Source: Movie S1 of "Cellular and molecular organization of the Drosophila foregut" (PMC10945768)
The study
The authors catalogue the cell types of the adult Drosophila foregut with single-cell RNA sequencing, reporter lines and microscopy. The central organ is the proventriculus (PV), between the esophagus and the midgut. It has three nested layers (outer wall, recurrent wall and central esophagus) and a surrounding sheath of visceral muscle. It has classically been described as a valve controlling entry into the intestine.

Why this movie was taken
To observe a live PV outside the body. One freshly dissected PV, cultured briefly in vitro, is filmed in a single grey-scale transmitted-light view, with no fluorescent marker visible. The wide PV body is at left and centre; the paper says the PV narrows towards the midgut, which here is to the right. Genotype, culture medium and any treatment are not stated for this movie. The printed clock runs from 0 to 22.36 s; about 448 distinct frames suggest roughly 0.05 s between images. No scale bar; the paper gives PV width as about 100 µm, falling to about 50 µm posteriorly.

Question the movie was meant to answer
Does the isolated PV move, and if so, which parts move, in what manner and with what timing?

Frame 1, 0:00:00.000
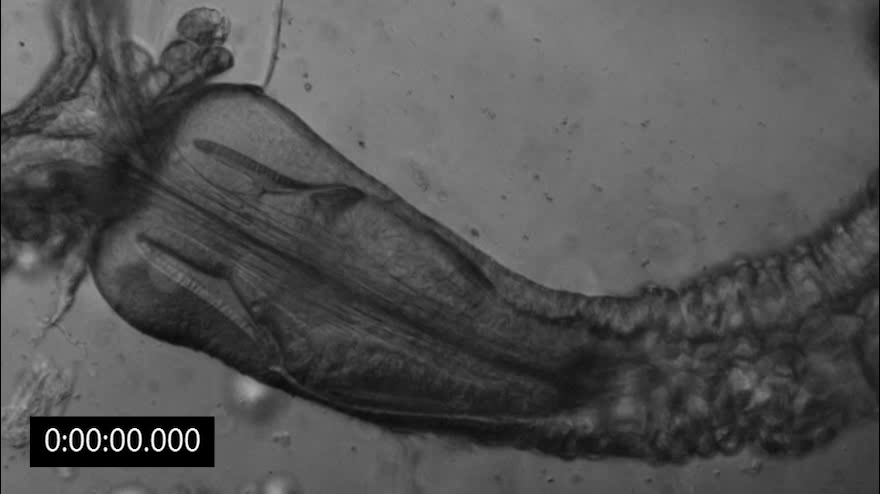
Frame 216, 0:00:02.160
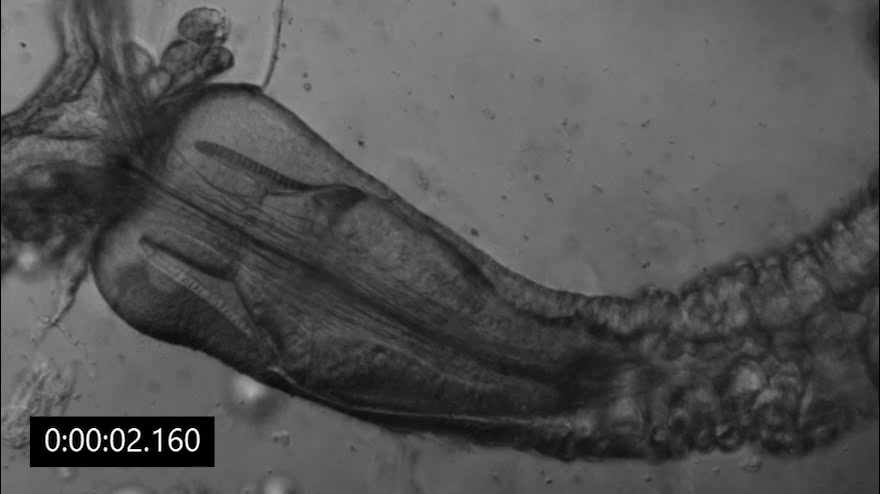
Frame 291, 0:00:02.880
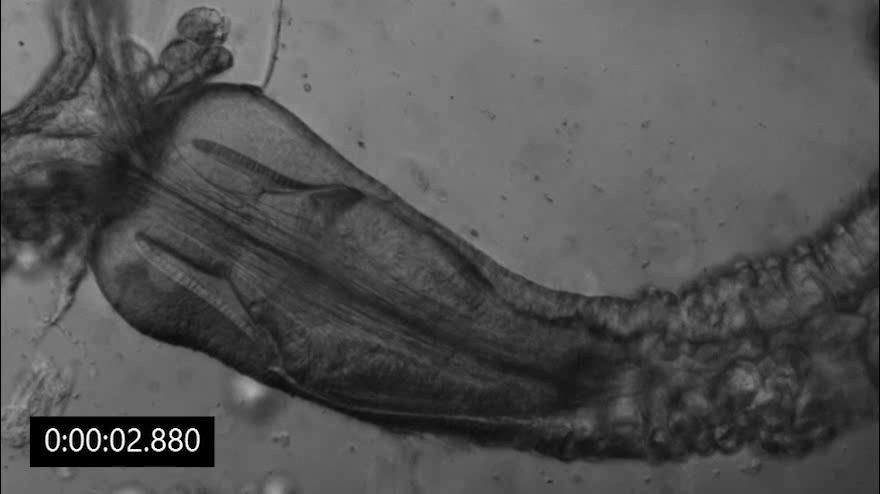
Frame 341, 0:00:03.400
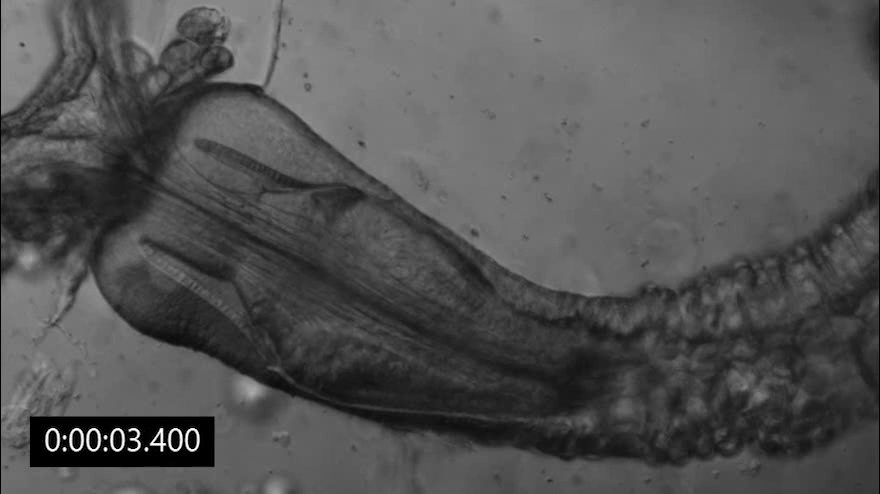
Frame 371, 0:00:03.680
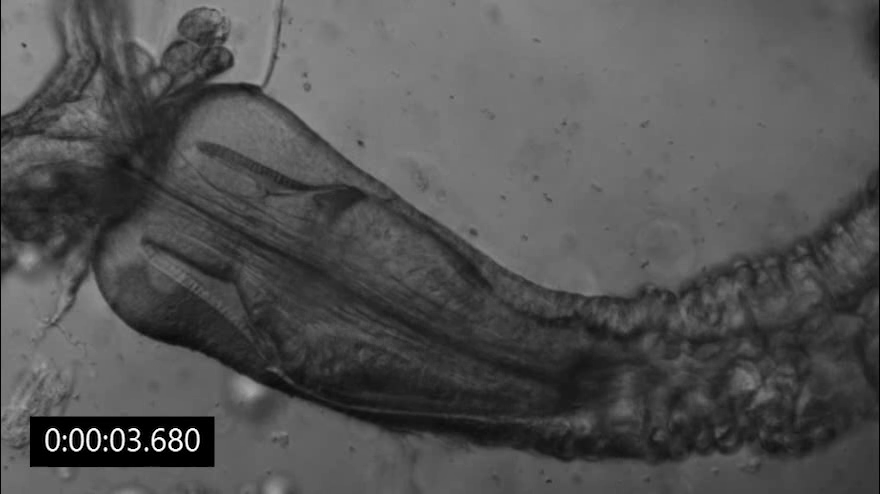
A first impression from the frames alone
The isolated proventriculus combines a regular whole-core twitch with irregular, slower sector pulls. Frames show 17 twitches about 1.1-1.7 s apart that move the esophagus and both folds together, plus at least six slower one-sided pulls in which tissue converges from both ends of a fold. Suspended particles stay still while the organ moves, which rules out stage motion as the source. A simple ring valve would be expected to close evenly, so contraction by sector is unusual. I infer two muscle sets, or one muscle with two kinds of control, such as a fast pacemaker and a slower local drive. The background names a muscle sheath but no such division.

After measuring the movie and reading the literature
Fly gut valve jogs whole, shortens side-first
In one isolated fly foregut valve, 17 quick beats about 1.4 seconds apart jogged the whole organ, and four slower contractions each began in the front half of one fold, staying on that side in two of the four.

What cannot be tested should come first. This is one organ in one movie, with no muscle marker and no nerve manipulation. The movements can be described; their cause and control cannot.

The proventriculus sits between esophagus and midgut and is usually described as a valve. The first reader saw a regular whole-core twitch and irregular pulls on one side. Both kinds of movement are there, but the description needs narrowing.

The beat occurs 17 times, every 1.37 s on average (1.08-1.72 s). It moves neck, ganglion, outer wall, esophagus and folds within one frame, and most of the midgut about 0.1 s later. It is therefore a movement of the whole organ. In 10 undisturbed beats the lower fold and esophagus hardly changed length; the upper fold shortened by 1.7%.

The pulls form four clusters. Each begins in the front half of one fold: lower, upper, lower, upper (6.2, 3.7, 6.2 and 7.8% shortening). They rise in about 0.3 s, against 0.12 s for the beat, and three tracking window sizes agree. Only the two upper-led pulls stay one-sided; the lower-led pair spread to the upper fold at 2.2-2.4%. The rear of the same fold stretches, so total fold length falls by only 0.8-2.7%. Two further events compress the rear of both folds. The reader's six one-sided pulls therefore become four one-sided starts.

Longitudinal muscle contracting on one side of the core is the natural reading. The source paper shows longitudinal bundles along the core and angled fibres at the neck, but in other, fixed organs, so the link is inference. Different muscle groups are likely (about 65%). Two independent controls are not supported: beat intervals containing a pull are longer (p=0.039, uncorrected, n=4), beat size correlates with upper-fold shortening (p=0.046, uncorrected), and upper shortening is graded. Onset phase showed no significant locking, but four events cannot prove independence.

Artefact is unlikely as the main cause. Free specks barely move, although one beside the neck moves with the organ. The lower fold loses 12-13% sharpness in the 17 s pull, so some out-of-plane motion occurs there.

The paper says the organ pulsates 'in rhythmical waves' consistent with a valve; no timing or sectors were found in its text passages, Figs 1, 3, 5 and 6, or supplement text. Asynchronous local longitudinal contraction is known in adult midgut (PMC6138423). What remains new is a live, timed example in one proventriculus. Muscle calcium imaging in several organs, with and without the ganglion, would decide the rest.

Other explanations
(1) One pacemaker or coupled rhythms, with longitudinal fibres recruited at some beats. For: longer beat intervals at pulls, the amplitude correlation, graded upper-fold shortening. Against: lower-front shortening is all-or-none and unrelated to beat size (rho -0.03); the 6.60 s pull starts in mid-cycle. About 50% on the control question; not excluded.
(2) A wave winding round the core, seen as sectors in one focal plane. For: upper shortening follows lower in both lower-led clusters (peaks about 0.1 s later at 13 s, about 1.1 s at 3.5 s), with the esophagus in between at 3.8 s and last at 13.5 s. Against: no lower-front shortening precedes the two upper-led pulls, and the order is not constant. About 25%.
(3) Passive movement. Core jog carried by neck or midgut: about 60%; which leads cannot be resolved at 0.04 s. Pulls wholly passive: about 10%; rear-fold compression in the opposite fold may well be passive.
(4) Tilt, defocus or stage motion as the source of pulls: about 5%; a partial contribution at 17.2 s is likely given the sharpness drop.
(5) Spasm from dissection or agarose mounting: about 25% as trigger; untestable here.

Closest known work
Nearest: PMC6138423 (passages opened), adult Drosophila midgut. A longitudinal fibre is not contracted all along its length and not all contract at once, distinct from circular-muscle peristalsis. Same: local, asynchronous longitudinal action. Differs: midgut, fixed tissue, induced by bacteria. Left as new: the same kind of behaviour timed live in one proventriculus core, beside a fast beat.
PMC10945768 (opened): the same movie; rhythmic waves and fibre anatomy, no timing or sectors found.
PMC7616834 (passages opened): larval esophagus with neurogenic and myogenic regions, trigger waves often not progressing. Differs: larva, ring muscle, along the tube, not side to side.
PMC3429060 (passages opened): locust frontal and hypocerebral ganglia as foregut pattern generators.
PMC3969292 (passages opened): honeybee proventriculus contractions counted by eye as a twitch or wave.
PMC10030875 (passages opened): proventriculus furrows; no contraction data in the passages found.
PMC5363830 (abstract only): adult fly crop contractions.

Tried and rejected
Even ring closure at the beat: outer width changed under 1 px, with opposite signs along the organ; the lumen itself was not measured. Phase locking of pulls to beats: not significant for 4 fold pulls (p=0.49) or for 6 events of mixed type (p=0.24). My earlier statement that five of six pull onsets fall late in the beat mixed one-sided and two-sided events and is withdrawn. A regular 10 s pull cycle: p=0.14. Repeated frames: none in the kept set; a check's count of repeated clocks came from a crop that missed the digits. Twitch onset order within the organ: below the 0.04 s sampling. A last literature search was refused at the limit.

